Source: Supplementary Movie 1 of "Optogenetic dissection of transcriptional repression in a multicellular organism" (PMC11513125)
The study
The authors combine live imaging, light-controlled nuclear export and modelling in early Drosophila melanogaster embryos to study how the transcription factor Knirps controls a reporter gene driven by the even-skipped (eve) stripe 4+6 enhancer.

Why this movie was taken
It is the unperturbed reference, with no export light applied. Knirps carries a LlamaTag and a LEXY tag at its own locus. Green is maternally supplied EYFP that binds the LlamaTag; nuclear green reports Knirps concentration. Magenta is maternally supplied MCP-mCherry, which carries a nuclear localization signal and binds MS2 loops in nascent reporter RNA; a bright magenta spot marks an actively transcribing eve 4+6 locus. Single panel, confocal z stacks (0.5 µm steps) every 20 s. The printed clock gives minutes since the start of nuclear cycle 14, from 00:00 to 38:40. Scale bar 20 µm. In the matching figure anterior is to the left.

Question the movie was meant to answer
How do nuclear Knirps level and eve 4+6 transcription vary across the field and over time in nuclear cycle 14, and how do they relate to each other?

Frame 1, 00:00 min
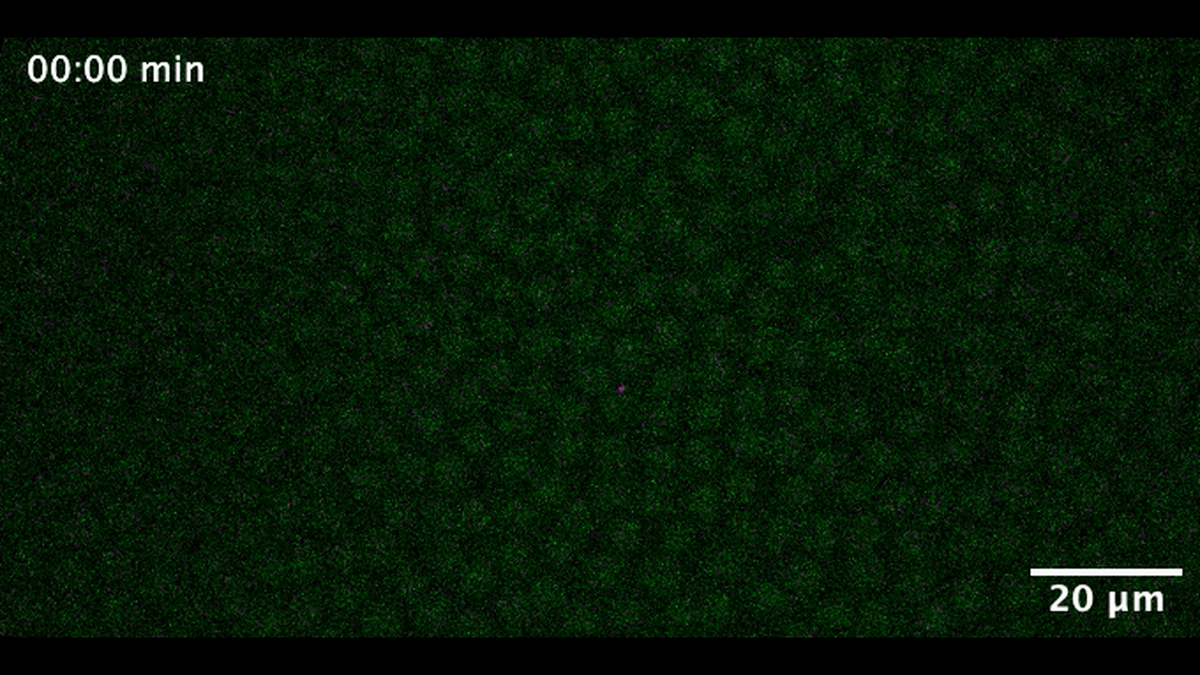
The embryo is a syncytium: thousands of nuclei share one cytoplasm beneath the surface, each reading gap-gene repressors to decide whether to transcribe eve. Knirps, made in a broad abdominal band, is known to repress the stripe 4+6 enhancer, so its domain normally carves the gap between the two stripes, while Hunchback limits their outer edges. New Knirps captures already mature maternal EYFP through its LlamaTag and carries it into nuclei, so nuclear EYFP follows Knirps with little maturation delay. MCP-mCherry gathers on nascent MS2 RNA, marking active reporter loci. LEXY would let light expel Knirps from nuclei; without that light, the movie shows how rising Knirps and transcription normally relate.

The system is close to its starting point. Nuclei have probably just re-formed after the thirteenth division, which halts transcription and disperses nuclear proteins. Nuclear EYFP is barely above the cytoplasm, tracing faint nuclei in the middle and posterior of the field and almost none at the anterior end. That may be an early Knirps bias, though unbound EYFP and uneven focus could contribute. A single compact MCP-mCherry spot stands out mid-field: possibly the first locus to fire, but one frame cannot exclude an aggregate. Essentially no reporter pattern exists yet.

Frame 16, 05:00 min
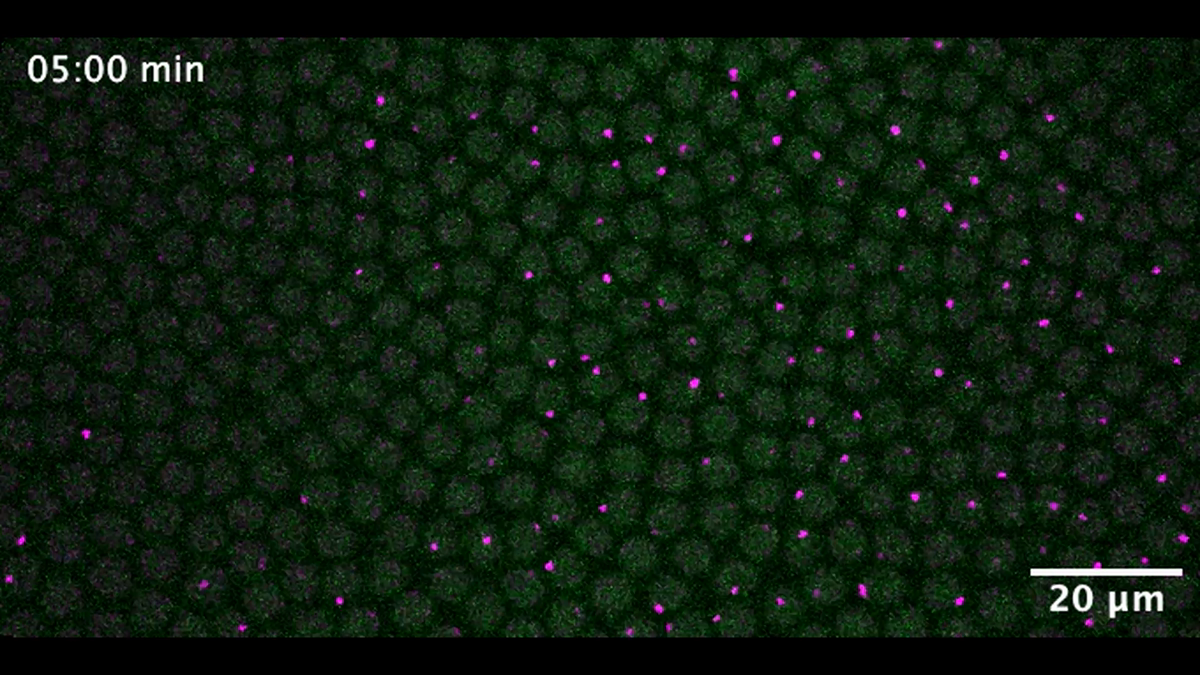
The embryo has switched on eve 4+6 across the middle and posterior of the field before Knirps can shape it. After about two minutes with almost no active loci, spots multiply from about 02:40, and many seen dim at 03:20 or 04:00 are brighter by 05:00. This fits polymerases loading and filling the gene after mitosis. Neighbouring nuclei start minutes apart, so onset probably depends on chance promoter firing, and most nuclei still lack a bright spot. The anterior third has few spots, perhaps because Hunchback represses there.

Nuclei have rounded out, and a faint mCherry haze inside them shows NLS-tagged MCP being reimported; low early MCP could hide the weakest first transcription. Nuclear EYFP is slightly stronger mid-field yet remains low, and loci fire there too, so Knirps is probably still below its repressive level.

The spot seen at 00:00 stayed dim and faded while a neighbour brightened, making it a doubtful "first locus".

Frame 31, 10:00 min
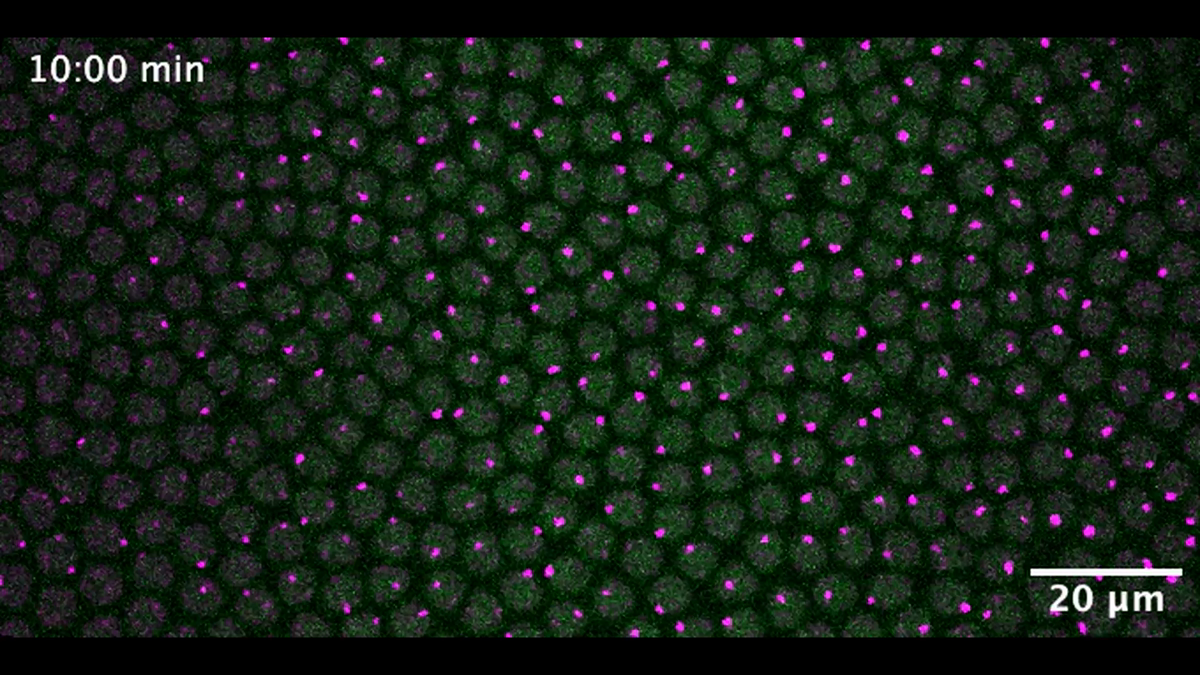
The embryo has moved from scattered firing to near-uniform eve 4+6 transcription through the middle and posterior of the field, where about nine in ten nuclei now carry a bright MCP-mCherry spot. Recruitment is quickest until about 06:00, then slower as late nuclei fill in. It also spreads forward: half the nuclei in most of the posterior half fire by about 05:20, but on the anterior flank this takes until roughly 07:20 to 08:40. Chance firing alone would not give that order, so a graded activator or an anterior repressor probably sets the delay. Most earlier blanks in the middle and posterior were delays.

Nuclear EYFP now stands out more clearly from the cytoplasm, in a broad rise strongest just posterior to mid-field, as Knirps accumulates. Transcription is rising in those same nuclei and no gap has opened. Since Knirps represses this enhancer, the shared rise probably reflects two processes restarting after mitosis, with Knirps still below an effective level. Nuclear MCP haze has also grown by about half since 05:00, which adds to spot brightness.

Anterior nuclei have low EYFP yet few, mostly dim spots, so Knirps cannot easily explain their silence. Hunchback remains a plausible but untested cause; the mCherry haze there argues against missing MCP.

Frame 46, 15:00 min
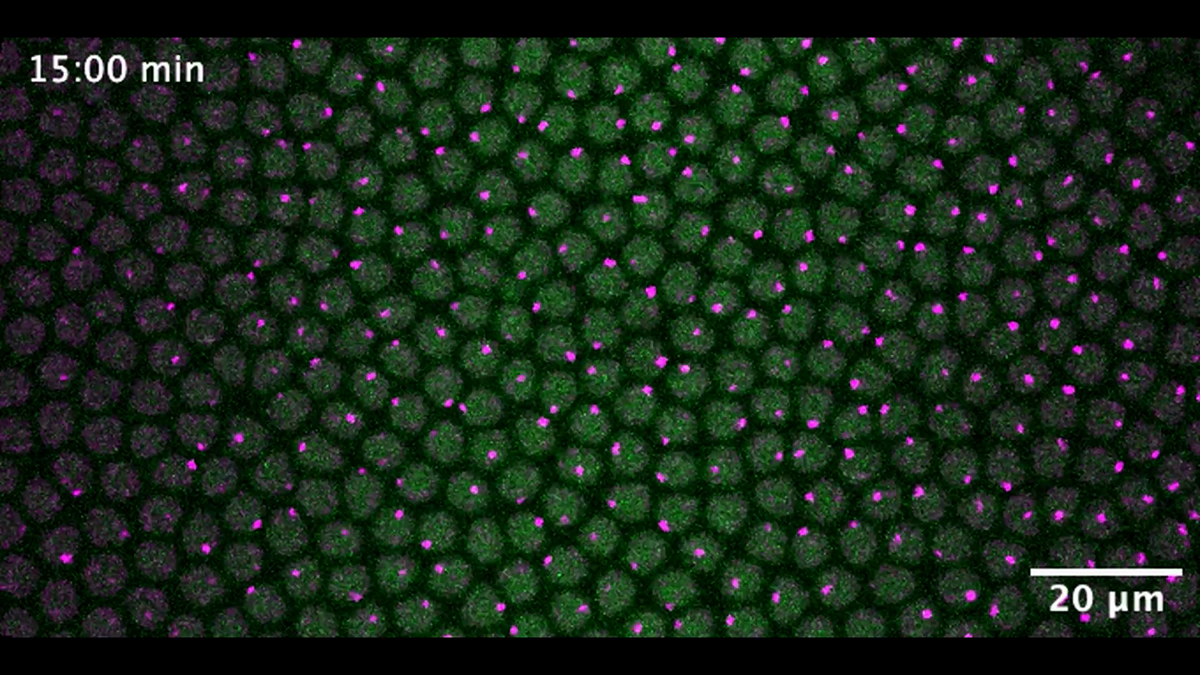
The embryo is building its Knirps band while eve 4+6 stays broadly on, so repressor and reporter overlap. Nuclear EYFP climbs by about a third in the middle of the field, and now grades down to low levels anteriorly and more gently posteriorly. The growing contrast between nuclei at similar stages favours local Knirps synthesis and import over a general recovery from mitosis.

About nine in ten mid-field nuclei still carry a bright spot, the same share as farther back, and many loci can be followed across the interval. Spots dim slightly between 14:00 and 15:00, but by a similar small amount in the Knirps-rich middle and in the posterior. A shared dip looks more like bursting, focus or a general easing of output than local repression, so Knirps, although clearly rising, has no separable effect yet. Polymerases already on the gene would also keep a spot lit for a while after initiation falls.

Anterior nuclei remain low in EYFP and mostly silent, so low Knirps alone does not turn the enhancer on.

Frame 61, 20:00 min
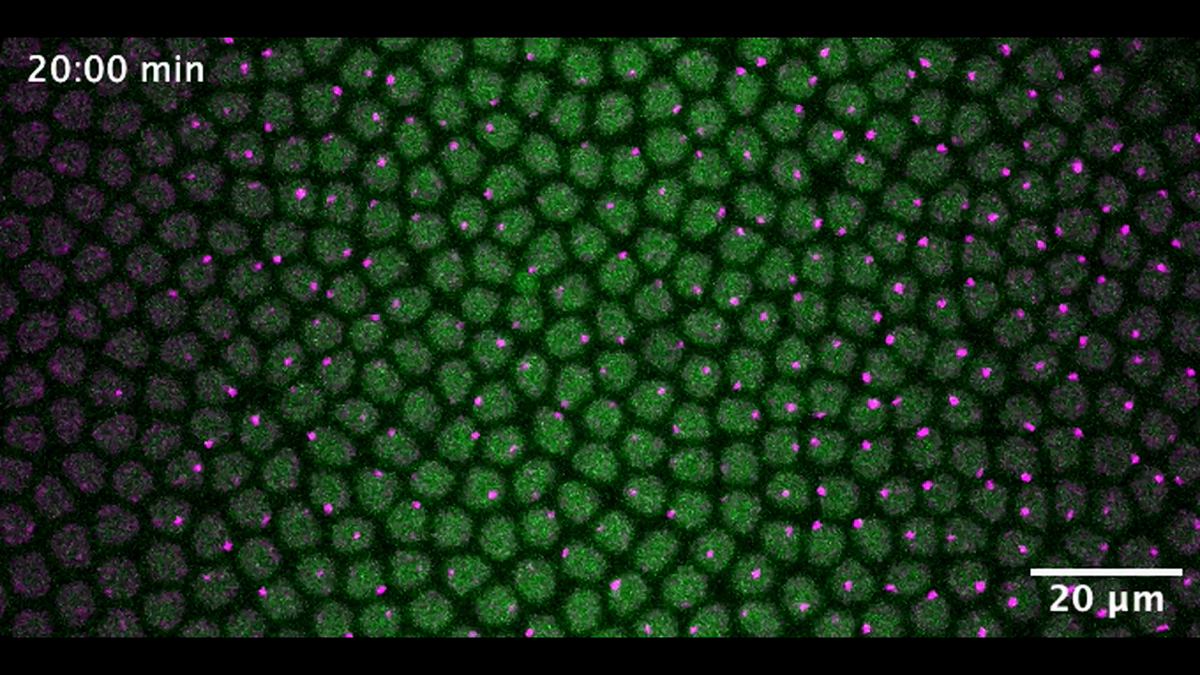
The embryo is starting to shut eve 4+6 down in the Knirps-rich middle. Nuclear EYFP keeps climbing there, and the MCP-mCherry spots weaken in the same nuclei. They are still bright at 16:00 and weaken from about 16:40; by 20:00 their mean brightness has roughly halved and about a third of mid-field nuclei have no bright spot. Posterior loci keep their brightness over the same minutes, which argues against bleaching or MCP shortage and is the first sign of local repression.

The decline is gradual and uneven: strong and silent loci still sit side by side. Nuclei probably cross an effective Knirps level at different times, and polymerases already on the gene must run off before a spot disappears. Whether each locus shuts off abruptly or lowers its output cannot be judged here.

Just anterior to the Knirps peak, a loose band of active loci persists, probably the emerging stripe 4. Farther anterior, the scattered spots have thinned further despite low EYFP, so another repressor, plausibly Hunchback, or weak activation must act there.

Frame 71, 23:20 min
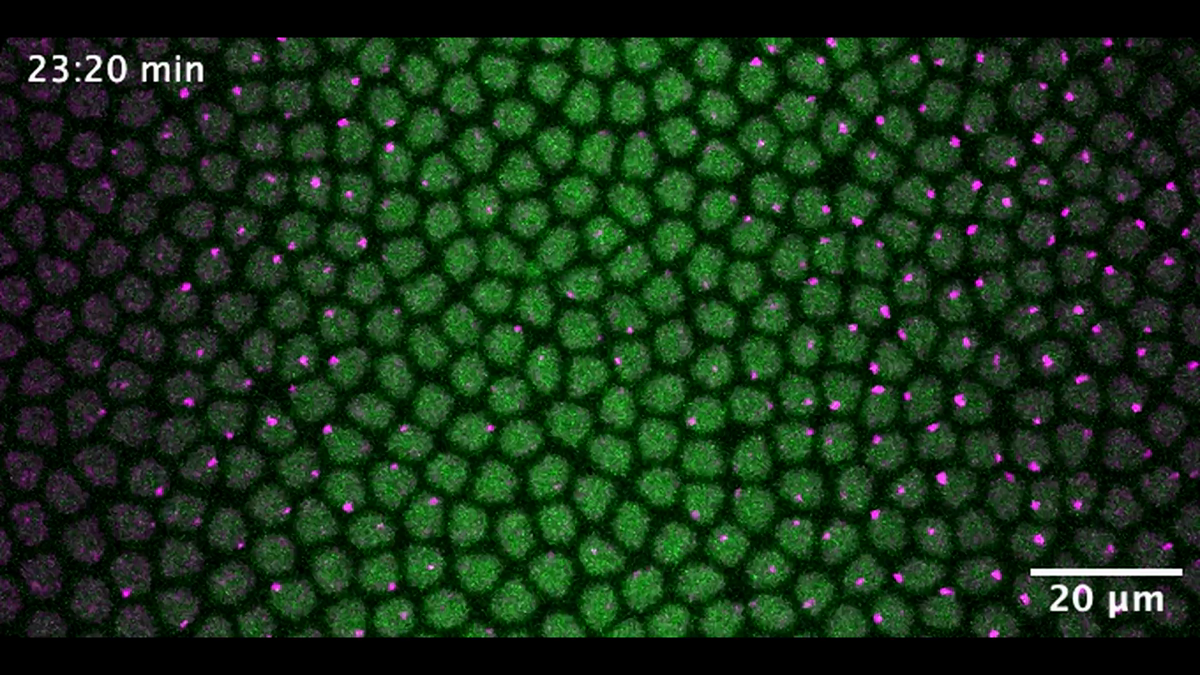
The embryo has now opened the inter-stripe gap: in the Knirps-rich middle, about four in five eve 4+6 loci have lost their bright MCP-mCherry spot, while nuclear EYFP continues to rise. Many spots there are still clear at 21:00, shrink through about 22:20, and are sparse and mostly faint by 23:20. Posterior loci, in nuclei with less Knirps, stay bright, and a looser band persists on the anterior flank. These now look like early stripes 6 and 4, which strengthens the case for local repression.

A typical mid-field locus takes about four minutes to fade, longer than the roughly 2.3 minutes estimated for polymerases to cross another eve reporter (PMC7864633). If this reporter is of similar length, run-off alone is too quick, and initiation probably fell gradually or in rarer bursts. Nuclei do not fade in step: one mid-field locus brightens around 21:40–22:40 before dimming.

The two flanks also read the same Knirps differently. Among nuclei with similar intermediate EYFP, about a third are active on the anterior flank but nearly three quarters on the posterior flank. Knirps level alone therefore does not set activity; position-dependent activators or other repressors probably shift the level needed.

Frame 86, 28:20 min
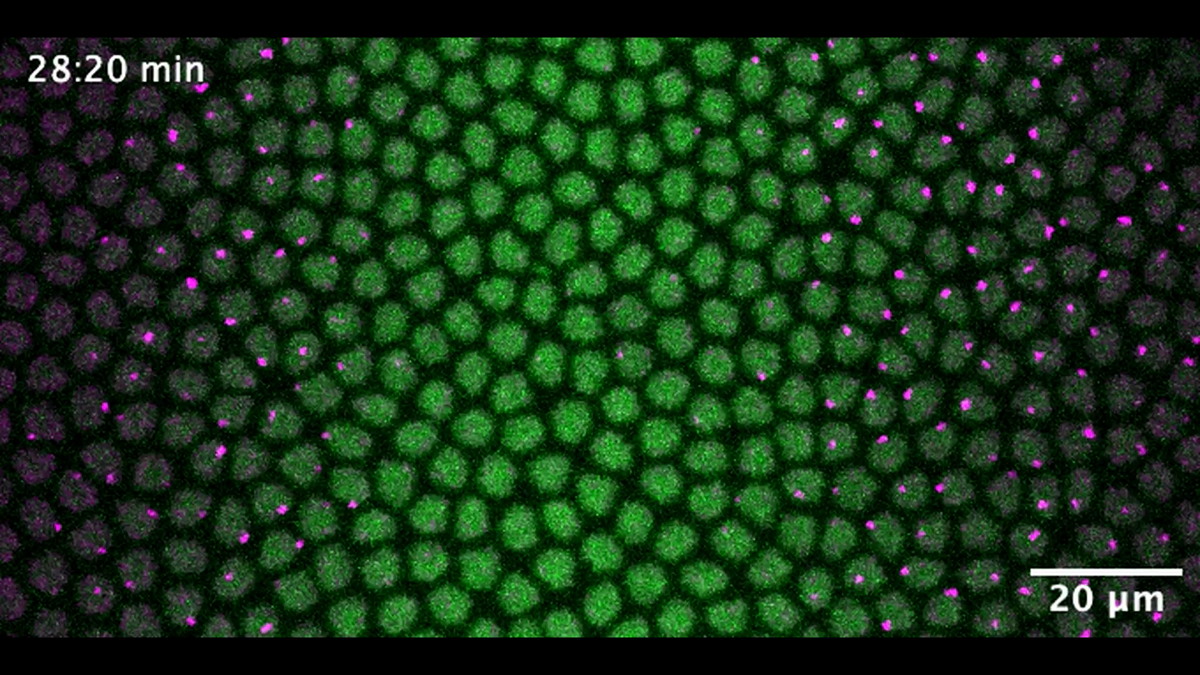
The embryo is completing the inter-stripe gap: where Knirps is highest, almost every remaining eve 4+6 locus goes quiet. Faint spots still dot the mid-field at 24:00–25:00 and most are gone by about 26:40. Nuclear EYFP keeps rising in the middle and on the inner side of stripe 4, but has nearly levelled off on the posterior flank. Few cleared loci visibly relight, so repression now looks sustained, though rare or weak bursts could be missed.

The gap also widens as loci at its edges drop out, giving stripes 4 and 6 clearer inner borders. Stripe 4's centre moves forward by roughly one to two nuclear rows, with active loci in some previously quiet anterior nuclei. Posterior gap domains are known to shift anteriorly (PMC2646127), and something similar probably happens here, perhaps with Hunchback retreating. Stripe 6 meanwhile begins to lose loci at its far posterior edge, where Knirps stays low, so another influence must act there.

One mid-field nucleus keeps a small spot through most of the interval and holds somewhat less EYFP than its neighbours. This hints that each nucleus reads its own Knirps level, but one nucleus, possibly at a different depth, proves little. Bright loci in the core of stripe 6 again argue against bleaching.

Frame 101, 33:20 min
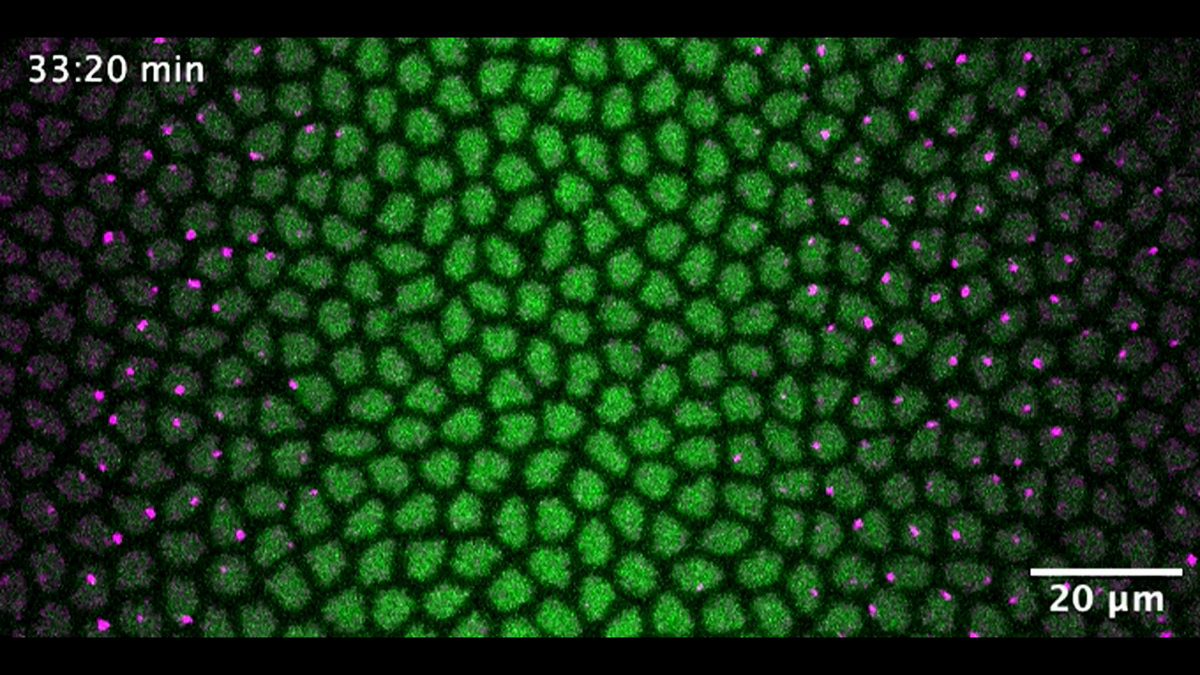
The embryo is holding the inter-stripe gap shut while it sharpens stripe 4. Knirps accumulation is slowing: nuclear EYFP in the middle gains only about a tenth over these five minutes and no longer rises on the posterior flank. Mid-field loci stay almost entirely silent, so repression has now persisted for several minutes. It is not absolute: a neighbour of the low-EYFP nucleus flashes weakly near 30:40, and a spot relights at the gap's posterior edge by 32:40. The low-EYFP nucleus itself dims after 30:40, is dark by 32:40 and flickers once at 33:00. Its EYFP had meanwhile climbed by about a sixth, nearing that of its neighbours, so its silence may mean Knirps caught up there, although chance bursting is also possible.

Stripe 4 loses more loci on its inner side, where Knirps is still building, while its forward ones stay or become bright. Nuclei barely move, so the forward shift comes from a change in which nuclei transcribe, as reported for eve stripes in live embryos (PMC7864633). Stripe 6 holds most of its core but dims slightly toward the posterior, where Knirps is low. Posterior Hunchback is known to help limit that border and probably does so here.

Many nuclei are becoming angular or elongated, probably from crowding as cellularization proceeds.

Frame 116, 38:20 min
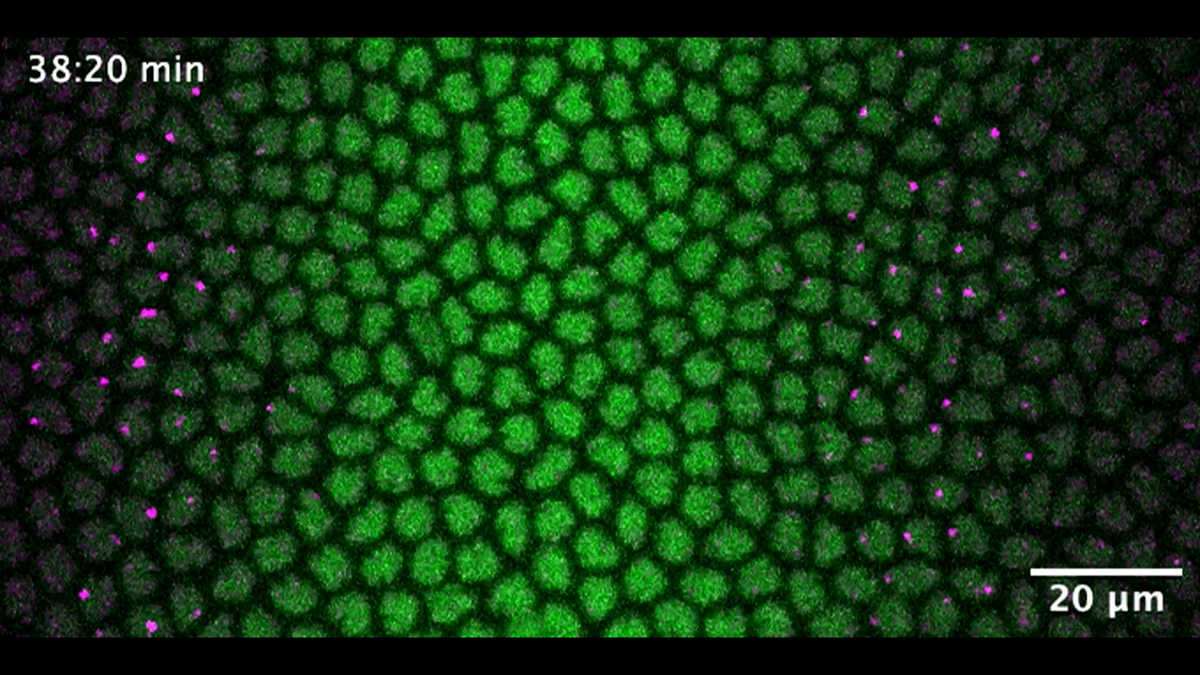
The embryo now confines eve 4+6 to two narrow stripes, while Knirps has levelled off at its highest value between them and the gap stays almost silent. Stripe 4 is now a tight strip of bright loci in Knirps-poor nuclei. The last spots straggling on its inner side linger to about 36:40, then fade or vanish, and its brightest loci begin to weaken too.

Stripe 6 declines throughout the interval. Its far posterior loci are nearly gone by 35:20, its inner edge empties by about 37:00, and its core is roughly half as bright by 38:20. Knirps on the posterior flank is steady or falling slightly, so rising Knirps cannot explain this wider decline. Posterior Hunchback or falling activation may contribute. Free nuclear MCP-mCherry fades by about 15% at both ends of the field, so bleaching or depth adds some dimming, but too little to account for stripe 6.

A few gap nuclei look EYFP-poor and dark. Even so, their EYFP remains around or above the level at which most mid-field loci had fallen silent, so their silence needs no memory of earlier Knirps. Across the movie, rising Knirps precedes sustained local shutdown, but low Knirps alone does not ensure transcription.

